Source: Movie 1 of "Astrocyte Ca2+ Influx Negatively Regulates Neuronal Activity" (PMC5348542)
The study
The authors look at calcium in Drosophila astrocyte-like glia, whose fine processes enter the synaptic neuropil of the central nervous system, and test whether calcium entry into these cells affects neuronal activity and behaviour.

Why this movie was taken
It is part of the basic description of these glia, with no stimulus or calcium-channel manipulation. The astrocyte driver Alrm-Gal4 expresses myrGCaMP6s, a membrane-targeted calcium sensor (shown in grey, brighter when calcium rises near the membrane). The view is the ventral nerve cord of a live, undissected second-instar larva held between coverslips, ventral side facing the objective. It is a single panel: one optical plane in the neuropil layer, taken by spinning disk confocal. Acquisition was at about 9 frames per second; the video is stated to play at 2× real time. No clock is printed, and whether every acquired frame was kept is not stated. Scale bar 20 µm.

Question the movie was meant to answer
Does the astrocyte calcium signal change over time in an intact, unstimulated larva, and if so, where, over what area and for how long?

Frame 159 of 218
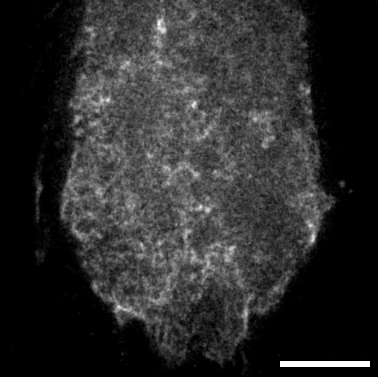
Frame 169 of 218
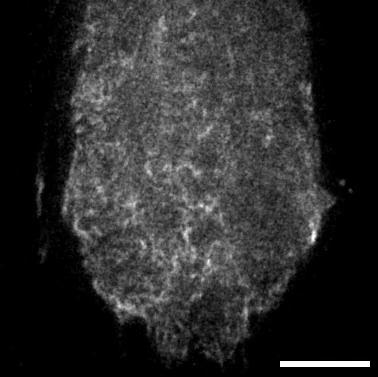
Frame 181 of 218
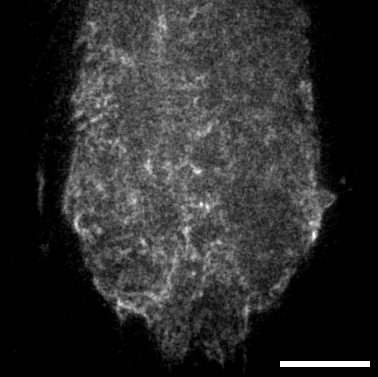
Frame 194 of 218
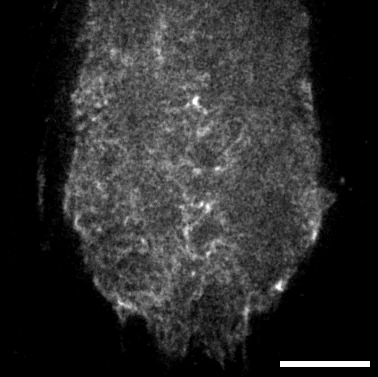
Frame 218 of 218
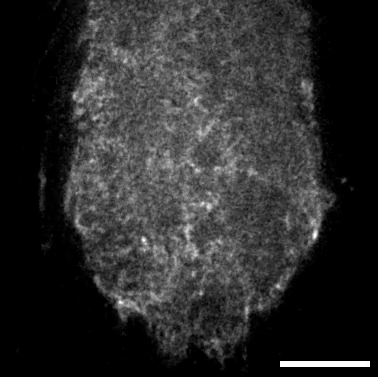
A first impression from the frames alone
Possible relay: a branched process fires, its strand dims, then the fan site about 9 µm away ignites and spreads to one side only. Seen: the branched process is bright at frame 187 and reduced to a thin strand by 193-194. The small spot near the strand's posterior end is brightening by 194 and is a large bright core by 199, with fine rays beside it at 199-211. The rays extend laterally and anteriorly; the arch-shaped branch on the medial side stays near baseline. Around frames 69-75 the same spot was bright and faint twigs appeared in a similar arrangement. Inference: calcium, or a regenerative signal, may travel about 9 µm along one branch in roughly a second, stall at a branch point, and then enter only the daughter twigs on one side. That would make branch points gates that set microdomain size. The alternative is two independent events plus a process tilting into focus. Earlier notes described the core-then-twigs order but not the one-sidedness.

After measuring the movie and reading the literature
A possible calcium relay between neighbouring hotspots, seen once
Once in this movie of a living fly larva, a branched astrocyte process lit up, its thin strand slowly lengthened, and about 1.3 seconds later a spot 8 micrometres away lit up and spread mainly to one side, but that spot also lit up twice without the first event, so a true relay remains unproven.

Three tests that a relay claim needs cannot be run here: a calcium-insensitive membrane channel, sparse labelling, and fast volume imaging. The case is also single: 1 node event, and 1 of 3 core/fan-site events preceded by it.

Fly astrocytes send fine branches among the synapses, and small patches of them brighten and fade in this resting larva. The first reader saw a branched process fire and a spot nearby ignite and spread to one side. That sequence is real. The node rises at frame 182; the fan core, about 8.3 µm away, half-rises at frame 194, about 1.3 s later if frames were kept at 9 Hz. The fan is mainly lateral and anterolateral, with some early signal to the southwest and west close to the core. The tissue barely moved in this interval.

Does the signal travel? Partly so. The strand brightens outward, at 3.3-4.4 µm by frames 185-187, 4.4-5.3 µm by 188-190 and 5.3-6.2 µm by 188-193, before the core rises; 6.2-7.1 µm follows at 194-196. That corrects my first report, which called the gap empty. The rise in the gap is unusual for this neuropil (p about 0.02), but it is one place chosen after looking, and its sharpness depends on the assumed route. The last stretch brightens only at frames 197-200, with or after the core, where my method is also less sensitive.

Against one relay, the fan site fired at frames 56 and 140 without a detected node event, though the earlier fan episode overlapped a small tissue shift. About 60% of events in this busy field have a neighbour firing within 2 s by chance, and ordered pairs show no excess. That test would catch relays if they made up about 30% of events, but not one rare case. Hand-read source traces from ROIs apparently near these sites show no +1.3 s lag, weakly.

I favour two independent recurrent hotspots at about 50%, a relay at about 30%, shared or sequential drive 15%, and focus 5%. A stall or gate at the branch point is untested, and fixed branch anatomy could equally produce a one-sided fan.

The source paper reports recurrent transients and infers subdomains, with no propagation claim in the passages read (Fig. 1). The nearest result is node-to-node spread through shafts in mouse astrocytes, PMC7170846; fly hotspots are in PMC7721441. What might be new is only one possible instance in a living fly larva.

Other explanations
A. Relay along one process: about 30%. For: ordered strand lengthening up to about 6 µm before the core rose, strand pointing at the fan, 1.3 s order. Against: the last 1-2 µm brightens with or after the core (z 3.6 only at f197-200), result depends on the assumed route (on-axis contrast at 5.3-6.2 µm, f191-193: z 0.7 to 4.2 over five routes), 2 of 3 fan-site events lacked a node event, n=1. A stall or gate adds a further unsupported step.

B. Shared or sequential external drive: about 15%. For: signals can span astrocyte borders in fly (PMC7721441); mouse authors raise sequential external activation. Source Fig. 1D ROIs 2 and 3 coincide in 2 of 6 onsets within 0.5 s (p=0.13), with core lags 0.0, -0.36 and -0.64 s and none at +1.3 s; hand-read, weak. Against: no recurrence here.

C. Focus or tilt: about 5%. Against: stable position f181-218, flat medial arch. For: no calcium-insensitive channel, and the earlier fan episode coincided with a roughly 4 px y-shift, which also weakens that episode as a comparison.

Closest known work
Nearest: PMC7170846 (opened, passages), mouse hippocampal astrocyte nodes and shafts. 59% of events stay in one node; some spread via shafts to neighbours; node first in 84% of multi-node events; amplitude ratio depends on shaft width. Same: node-shaft-node order and the gating idea. Differs: mammal, slices, resolved anatomy, smaller scale. Left as new: one possible instance in a living fly larva, over about 8 µm.

PMC7721441 (opened, Fig. 1 text and microdomain results): fly VNC astrocyte hotspots recur, sites without obvious synchrony, events can span cell borders. Differs: no branch-path timing in the passages read.

PMC5348542 (source, opened): recurrent transients, probably at these sites; no relay claimed.

PMC6726244 (opened, passages): simulation of fine-process signals; no matching relay found.

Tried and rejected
My first-round claim of an empty gap was rejected: that table itself shows a small rise at 5.5-6.7 µm at f188-193, and a check confirms ordered brightening with random-placement p about 0.02. A check had also given gap1 a first sustained rise at f187 and gap2 and core at f193. A synthetic front of dF/F 0.2-0.3 was recovered over about 7 µm, the last 1.5 µm needing about 0.5, so absence at the very end is weak evidence. Pair-excess test: none, low power for rare relays. Fig. 1D coincidence: 2 of 6, p=0.13, not claimed. Matching the movie to Fig. 1D failed. Drift as cause not supported at f181-218. Strict one-sidedness rejected: SW reached 0.33 at 13 px, W 0.42 at 9 px with fitted t50 191. Searches found no such relay in fly astrocytes.

